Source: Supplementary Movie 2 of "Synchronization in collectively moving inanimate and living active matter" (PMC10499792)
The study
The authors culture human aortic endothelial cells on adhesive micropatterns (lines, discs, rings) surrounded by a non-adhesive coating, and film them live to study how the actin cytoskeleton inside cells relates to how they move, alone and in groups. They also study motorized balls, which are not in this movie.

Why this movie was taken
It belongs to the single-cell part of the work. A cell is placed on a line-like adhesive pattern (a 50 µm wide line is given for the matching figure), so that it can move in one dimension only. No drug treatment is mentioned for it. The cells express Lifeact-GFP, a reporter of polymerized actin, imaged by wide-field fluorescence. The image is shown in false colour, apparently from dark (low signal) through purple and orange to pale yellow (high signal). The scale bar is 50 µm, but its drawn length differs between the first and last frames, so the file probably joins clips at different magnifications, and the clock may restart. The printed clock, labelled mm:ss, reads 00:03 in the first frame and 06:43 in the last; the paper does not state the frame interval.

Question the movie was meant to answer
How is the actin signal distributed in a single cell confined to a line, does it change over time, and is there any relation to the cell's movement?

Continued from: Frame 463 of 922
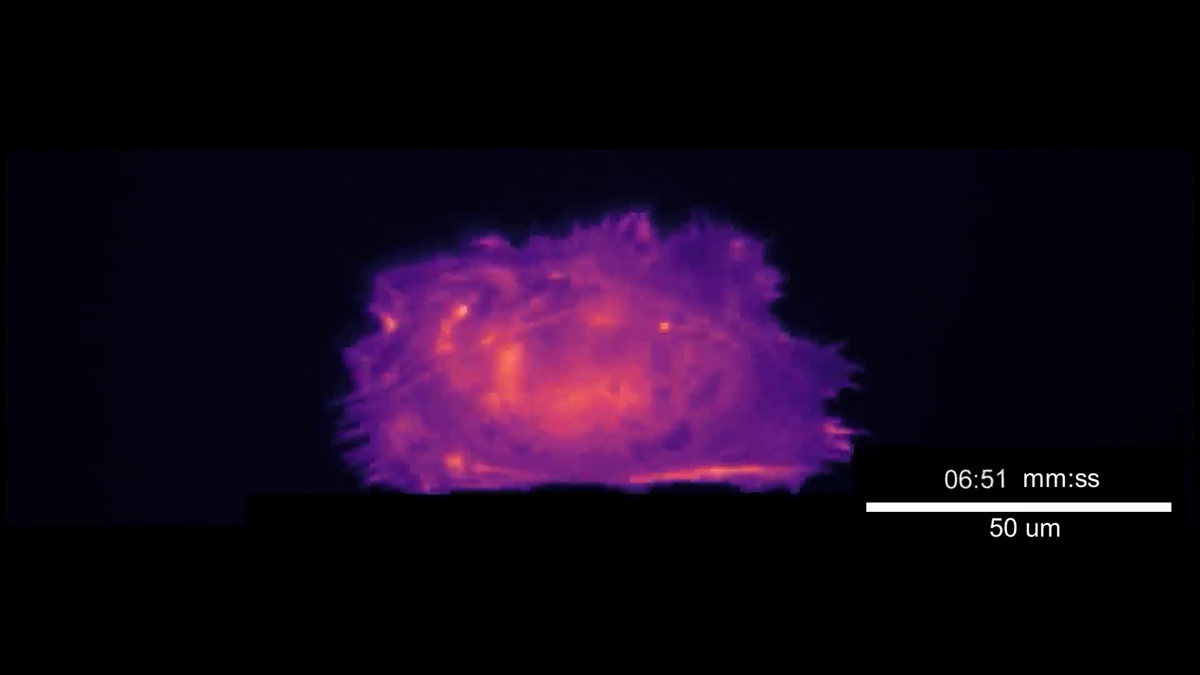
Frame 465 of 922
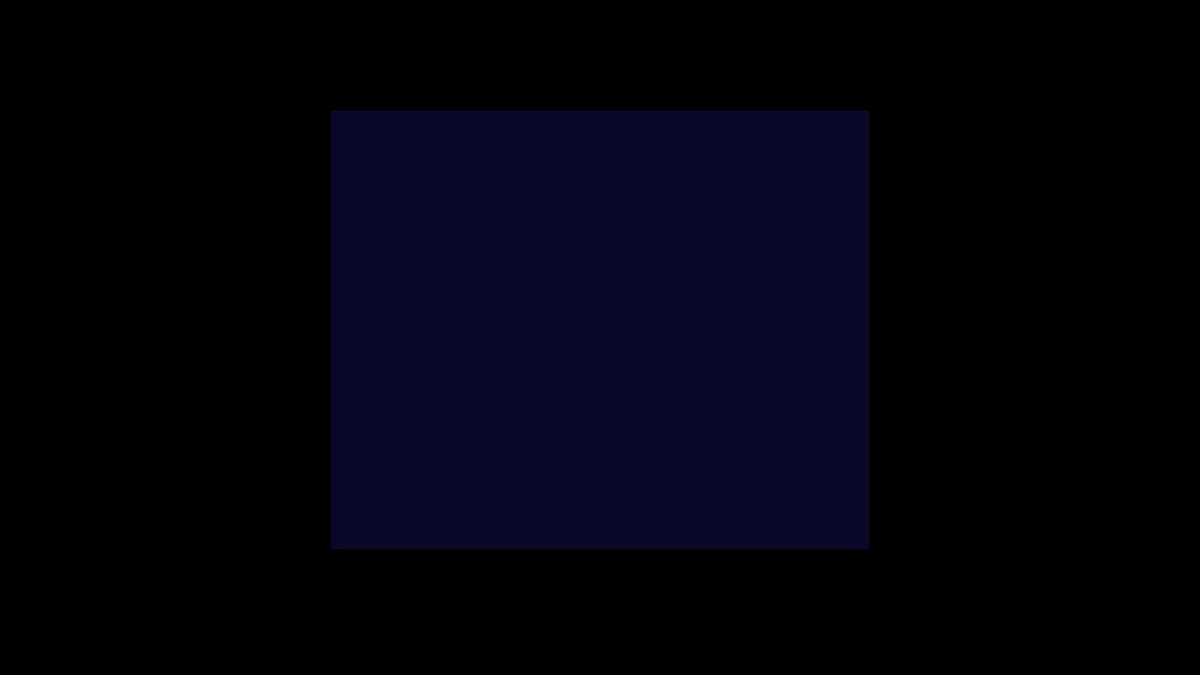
Nothing can be said about the cell in this interval, because the recording cuts to an empty field with no cell, clock or scale bar. This is almost certainly a break between joined clips. The cell was still well spread, with actin along its attached border, just before the cut, and no rounding or peeling preceded it, so its disappearance is not evidence of death, detachment or loss of polymerized actin.

For the question asked, this first cell showed an uneven, continually changing actin distribution. Arcs and patches often came before local protrusion, probably as branched actin pushed the membrane, yet they did not reliably set the direction of the whole cell. Competing assembly at several edges, contraction and adhesion failure probably decided the net movement together. That rests on one cell. Whatever follows may be another cell at another magnification, so front, rear and clock should be established afresh.

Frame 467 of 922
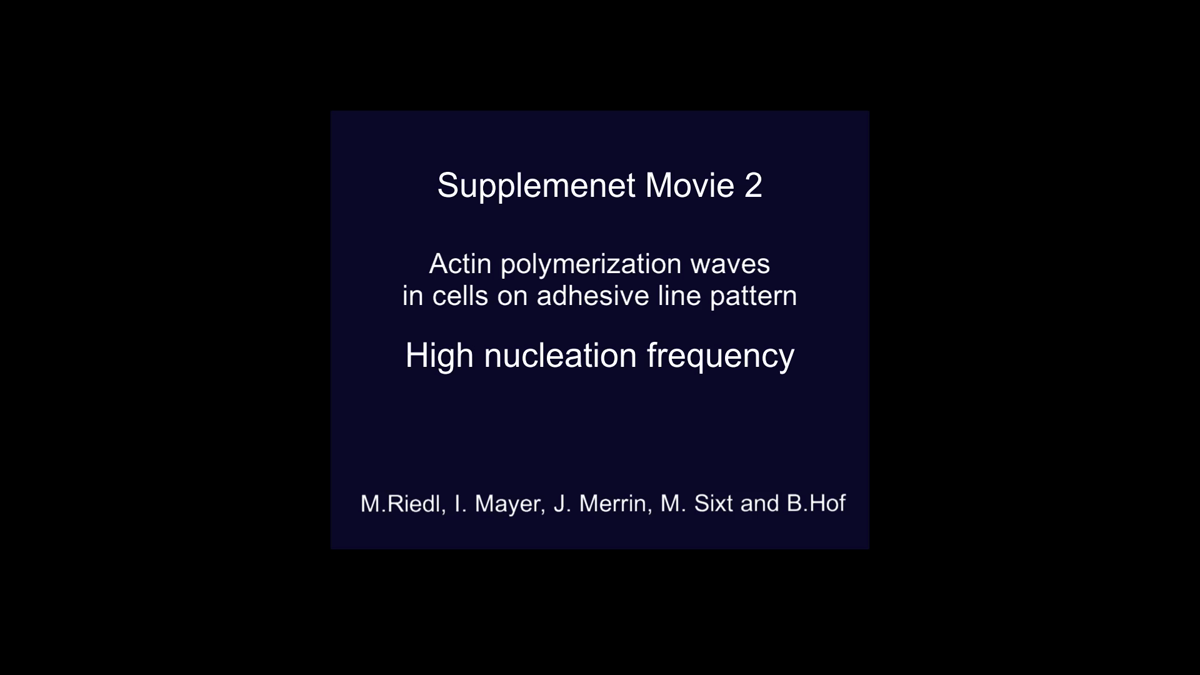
No cell is in view: a title card confirms that the recording was cut between clips, so the first cell's disappearance was an edit and not a biological event. The card again names the phenomenon as actin polymerization waves and now reads "high nucleation frequency", the counterpart of the "low nucleation frequency" card that opened the first clip. The two cells are therefore shown as a comparison of how often new waves start. That is the authors' label and not new evidence from a cell.

No treatment is mentioned, so this may be natural variation between cells. In aortic endothelial cells, colliding waves annihilate because each runs into the recovering zone behind the other, and on 50 µm lines cells with more frequent nucleation migrate faster (PMC10643615). That predicts a faster second cell. It does not say how direction is held: nucleation at scattered sites might pit protrusions against each other, whereas a site firing repeatedly at one end could sustain a direction. The next cell can be compared with the first through where its waves start and how its speed and turning differ.

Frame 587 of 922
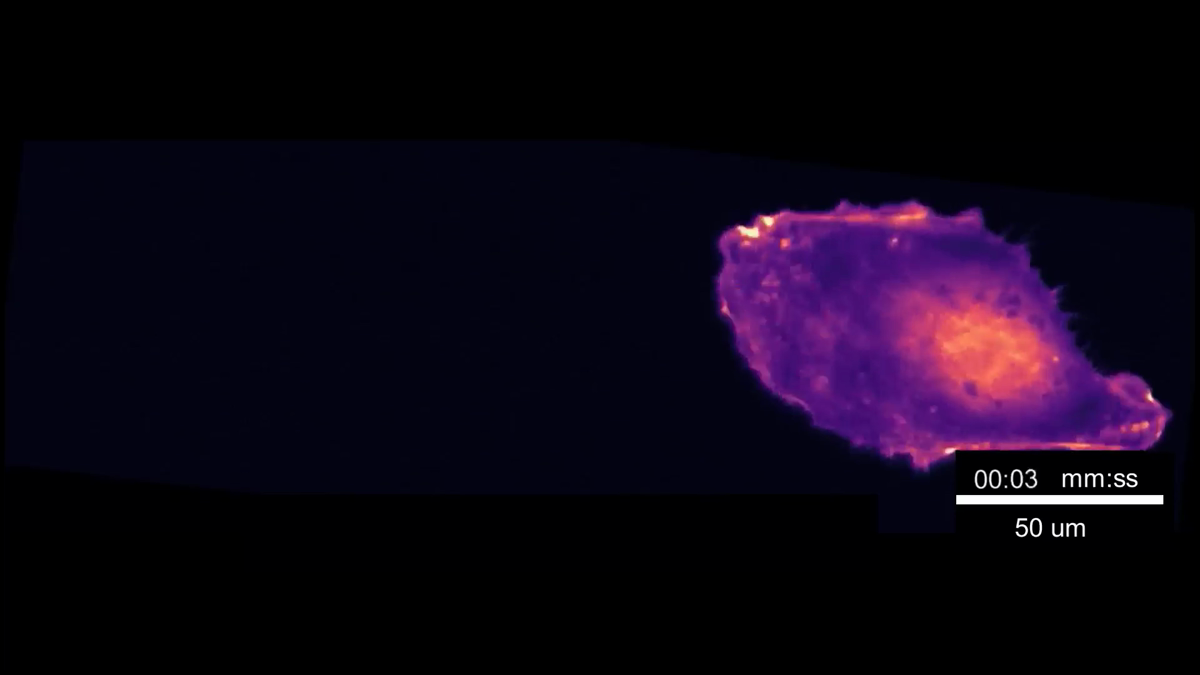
A new endothelial cell now lies on the stripe, and its clock restarts at 00:03. It is polarized in shape, about 110 µm long, with a broad, rounded end tapering to a narrow tail. The broad end is thin and rimmed by a fine line of actin, with its most intense clusters at one corner, probably fresh branched assembly. Between tail and body, one flank has come off its border, leaving a slanted edge with fine spikes that are probably retraction fibres. Straight, probably contractile bundles line the flanks still at the border.

The bright centre, set toward the tail, is probably mostly thick cell body around the nucleus, and its small dark spots are probably vesicles that exclude actin. This layout suggests the broad end will lead, but the tail tip also holds actin clusters, so a competing site is possible. No large arc is present, and one frame cannot test the "high nucleation frequency" label.

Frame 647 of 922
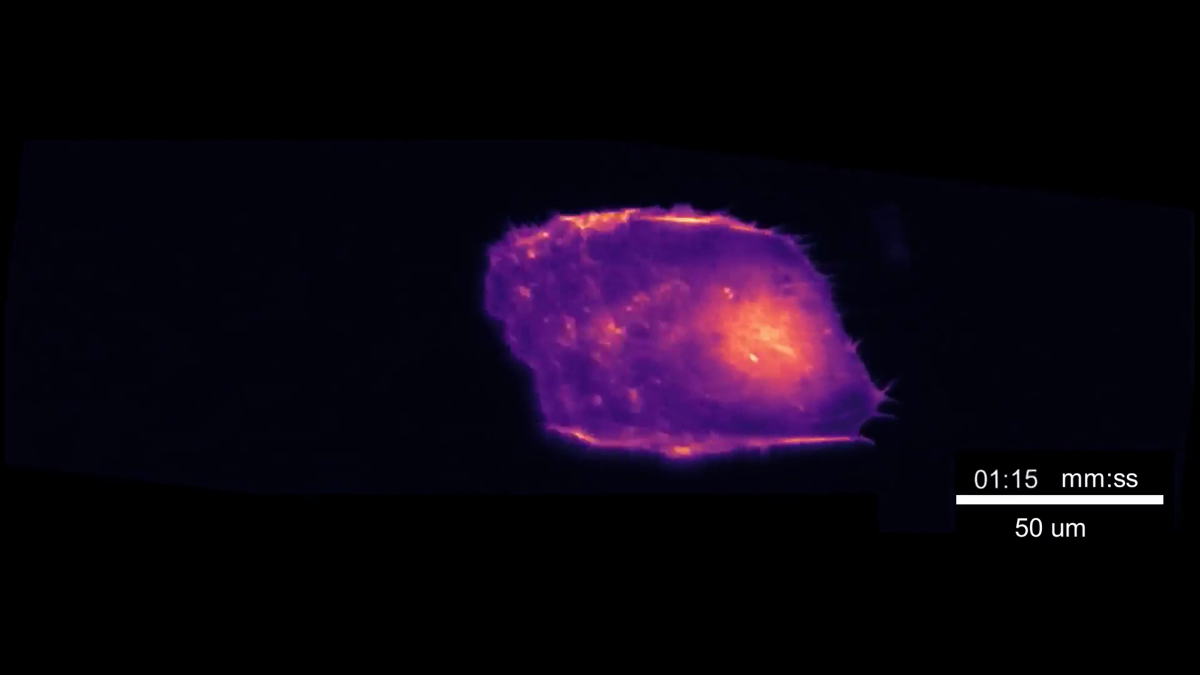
The second cell migrates persistently with its broad end leading, as its shape suggested. The front and cell body both advance 50-60 µm over 72 clock units. That is close to 50 µm per hour if the clock reads hours and minutes, a plausible endothelial speed.

Actin keeps reappearing in the front half, and one wave can be followed. A band of actin lights up just ahead of the cell body at 00:46; at 00:48 it has opened into two fronts around a dark centre, one at the body and one toward the leading end. The forward front breaks into clusters that lie about 25 µm further forward by 00:55. This fits a wave nucleating once and spreading outward, leaving a recovering zone behind. Assembly biased to this half probably sustains direction here. The leading edge itself is lined with actin by 01:03, as the front widens.

The rear briefly competes, spreading a fan over its peeled flank from 00:15 and holding an intense actin patch at 00:39. That patch has nearly gone by 00:43, before the rear withdraws about 40 µm by 01:03, leaving fine tethers, as contraction probably overcomes adhesion. Fibres crossing the bright centre at 00:39–00:51 show that it includes actin bundles as well as thickness.

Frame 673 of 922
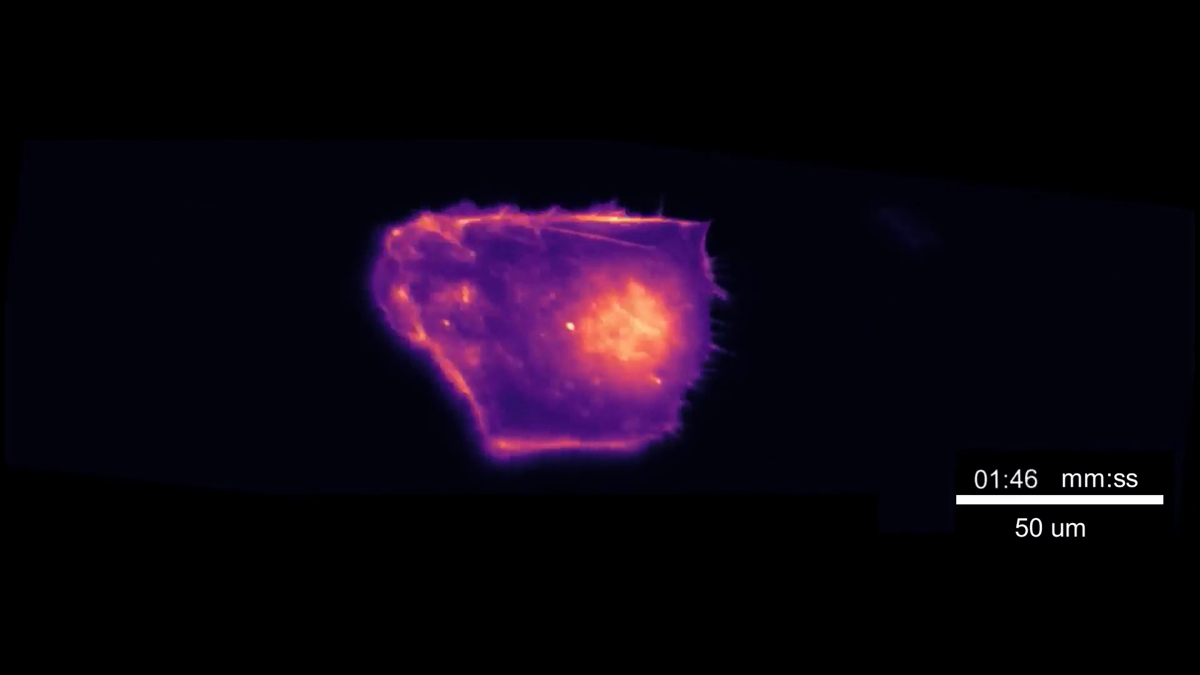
The second cell keeps its direction: its thick body moves about 32 µm in 31 clock units, again close to 1 µm per unit. Its front advances about 28 µm but stalls between 01:31 and 01:42, while the rear withdraws nearly 40 µm. The fastest rear step is a trailing corner giving way at 01:27–01:36, leaving a rounded edge with short retraction fibres, probably as contraction broke its adhesions.

Actin at the front comes in episodes. A line rims the slanted front at 01:27 and has weakened by 01:31; an intense wedge sits there at 01:42 and has gone by 01:46, when clusters lie near the leading corner, which bulges forward about 5 µm. Repeated assembly on this side probably renews protrusion, yet the front's lagging corner barely moves after the wedge, so the push is uneven.

A straight fibre inside one flank from 01:27 is probably an old edge bundle, enclosed as the membrane respread beyond it to the border.

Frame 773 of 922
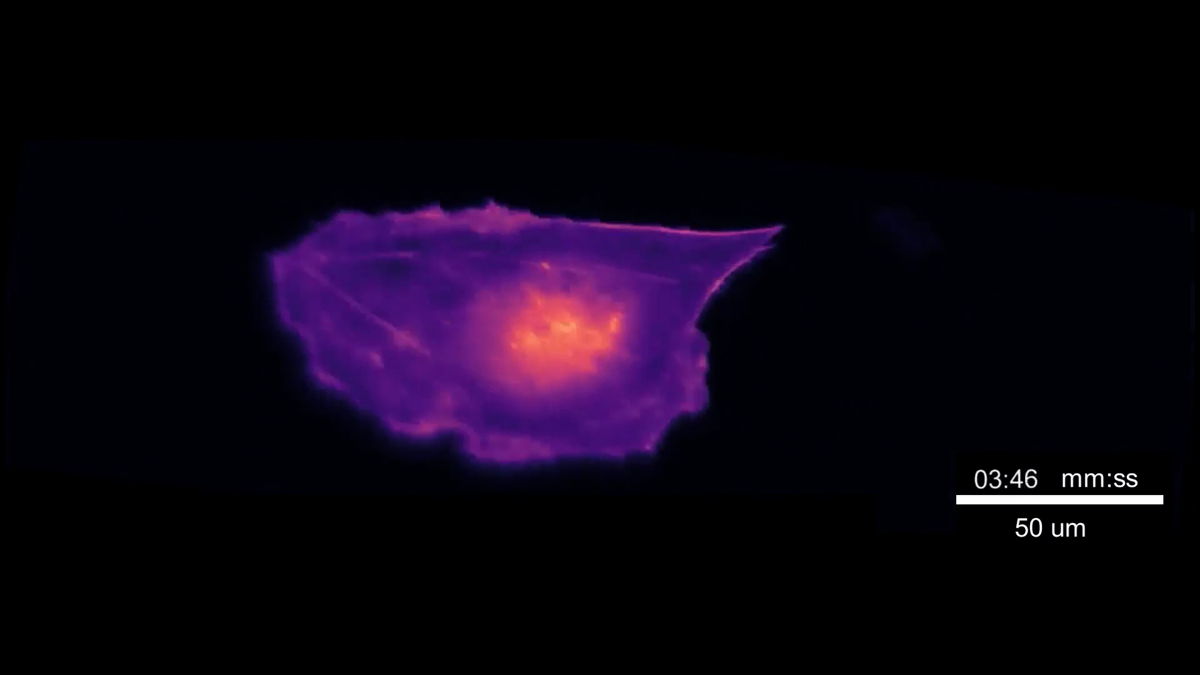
The second cell loses its persistence and nearly reverses before recovering its old polarity. Its front advances about 27 µm by 02:24 while the trailing end also protrudes, stretching the cell to about 155 µm by 03:07. The original front then narrows into a tail-like process, probably pulled in by contraction as the new broad end competes for adhesion and membrane.

That competing end is a site of wave nucleation. Actin spreads into it from one flank at 02:08–02:12 as it starts to protrude, and intense spots appear there at 02:46 and 03:03. The spot at 03:03 is followed by a beaded arc about 30 µm long, and another at 03:12 starts a wave that can be followed across the whole cell. It becomes an arc retreating from the competing tip by 03:17, passes the cell body at 03:27 and reaches the root of the narrowed original front by 03:34, moving about 85 µm at some 4 µm per clock unit.

The balance between the ends shifts with it. Once the wave has left, the competing end withdraws about 17 µm by 03:27, leaving retraction fibres, and further by 03:46 except for one tethered corner. The original front swells where the wave arrives and is broad again by 03:46. The body has moved only about 16 µm in 120 clock units, mostly early.

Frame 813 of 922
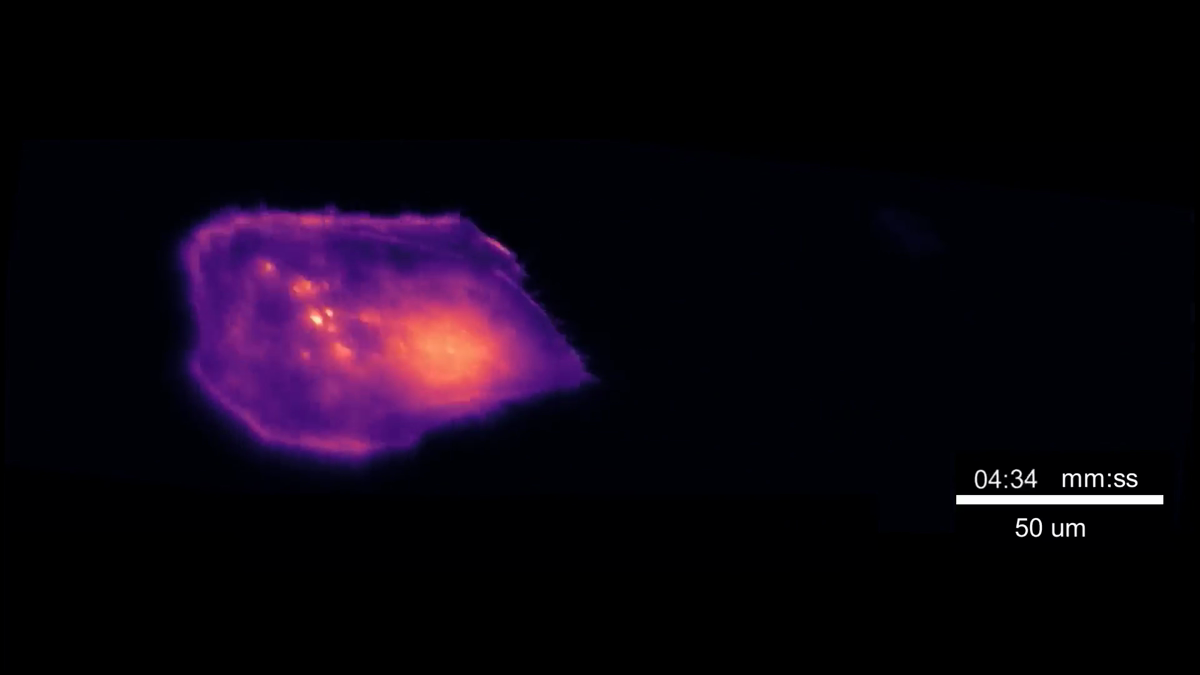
The second cell re-establishes migration toward its original front by pulling in its competing end. Over 48 clock units the front advances about 21 µm and the thick body about 25 µm.

The competing end does not give up at once. A patch behind the body at 03:48 lies along that end's edge by 03:51, and the concave edge fills and advances as the tethered corner disappears by 03:55, fitting a wave pushing the membrane. Actin is intense at one corner at 04:00, before the end extends as a narrow process to about 04:19. Its concave, actin-lined sides are probably under actomyosin tension. Between 04:24 and 04:34 it shortens by about 50 µm, leaving a slanted edge with retraction fibres, while the body moves forward about 10 µm; adhesion failure probably released it.

Actin meanwhile recurs in the front half: a row of clusters at 03:55, an intense spot at 04:19 and a chain by 04:34, with a rimmed front. This fits repeated nucleation renewing protrusion there. An edge patch also slides along one flank toward the tail, from 04:07 to 04:19, about 30 µm at some 2-3 µm per clock unit, and the flank bulges where it passes: a wave travelling sideways along the membrane.

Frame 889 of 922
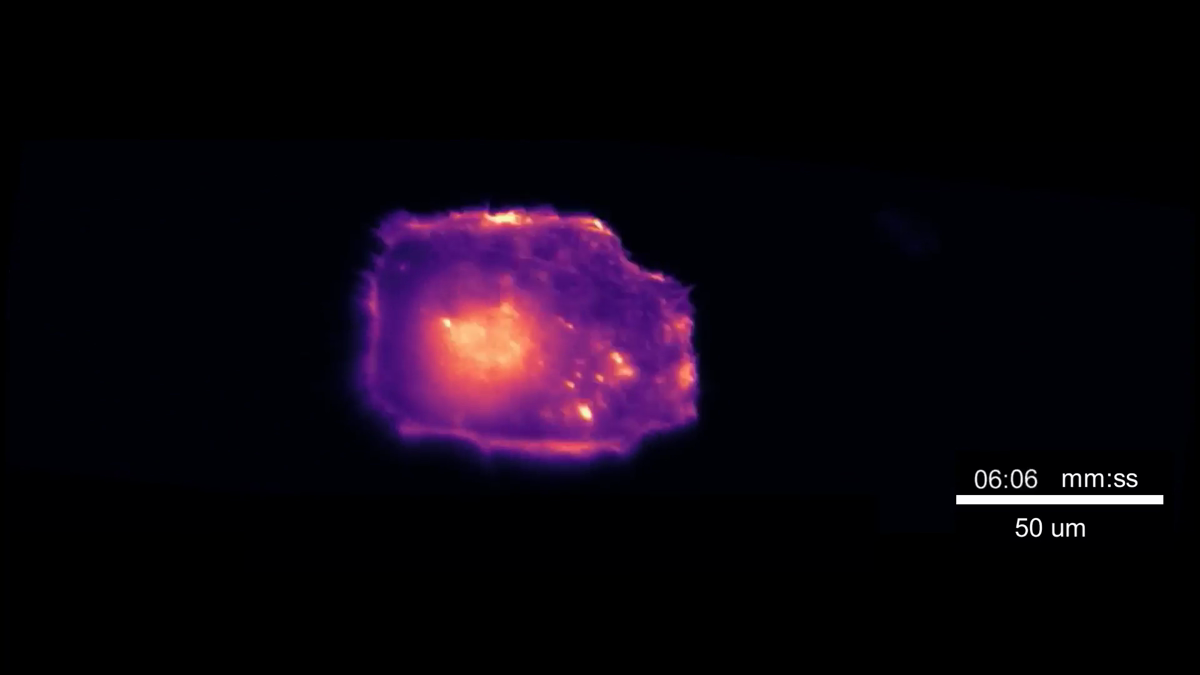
The second cell completes a true reversal, so the polarity it re-established earlier was only temporary. Its original front first advances about 41 µm but narrows into a tail by 05:36. It then withdraws more than 80 µm by 06:06, nearly 50 µm of it in about 2 clock units just before 05:51, which fits adhesions failing under tension at a poorly supported end. The body goes forward about 36 µm until 05:19, then returns about 43 µm by 06:06, trailing the new front.

Actin assembly at the old rear precedes this switch. After that tip retracts, an intense spot marks one rear corner at 04:48, and a small protrusion with a patch follows there. By 05:19 two patches lie behind a thin new sheet. Arcs up to about 30 µm long then form again and again between the body and the new edge, at 05:24, 05:36 and 05:48, each breaking into clusters that drift toward that edge. This fits waves nucleating repeatedly on one side while the sheet there spreads. The old front has lost its strong actin rim well before it collapses.

The reversal takes more than an hour of clock time if it reads hours and minutes, and goes with a change in where waves start. It does not show that frequent nucleation makes cells turn, since this cell also kept a direction through repeated waves.

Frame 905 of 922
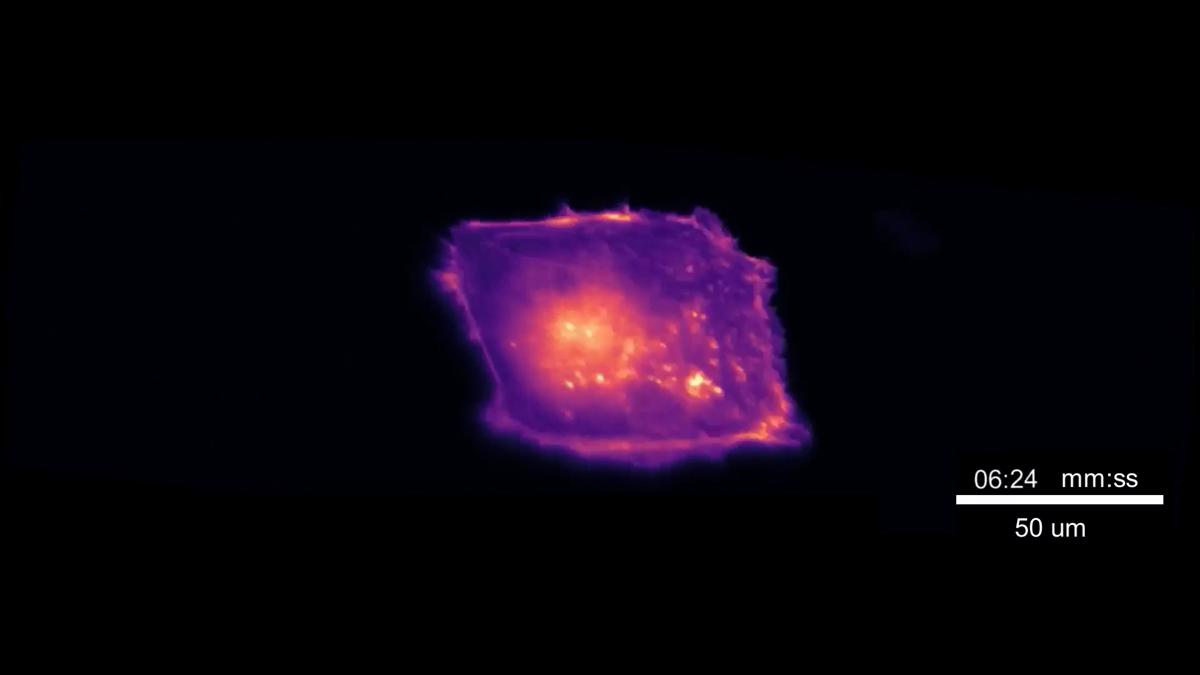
The second cell holds its reversed polarity and migrates behind its new front, so the reversal was more than a brief swing. Its thick body moves about 25 µm in 18 clock units, and its front gains roughly 20–28 µm, filling the earlier step at one front corner. The rear yields in stages: one corner withdraws about 17 µm between 06:10 and 06:15, leaving a straight, thin actin edge running to the lagging corner, which mostly follows by 06:24. This fits actomyosin tension releasing adhesions one at a time.

New actin assembly feeds the front half. Two intense patches appear over the body at 06:10, too brief and sharp to be thickness alone. A curved row of clusters lies ahead of the body at 06:15, then stronger clusters near the front at 06:19, and by 06:24 the corner on that side has actin along its rim and has pushed out about 12 µm. This fits a forward-travelling wave driving protrusion, though separate bursts remain possible.

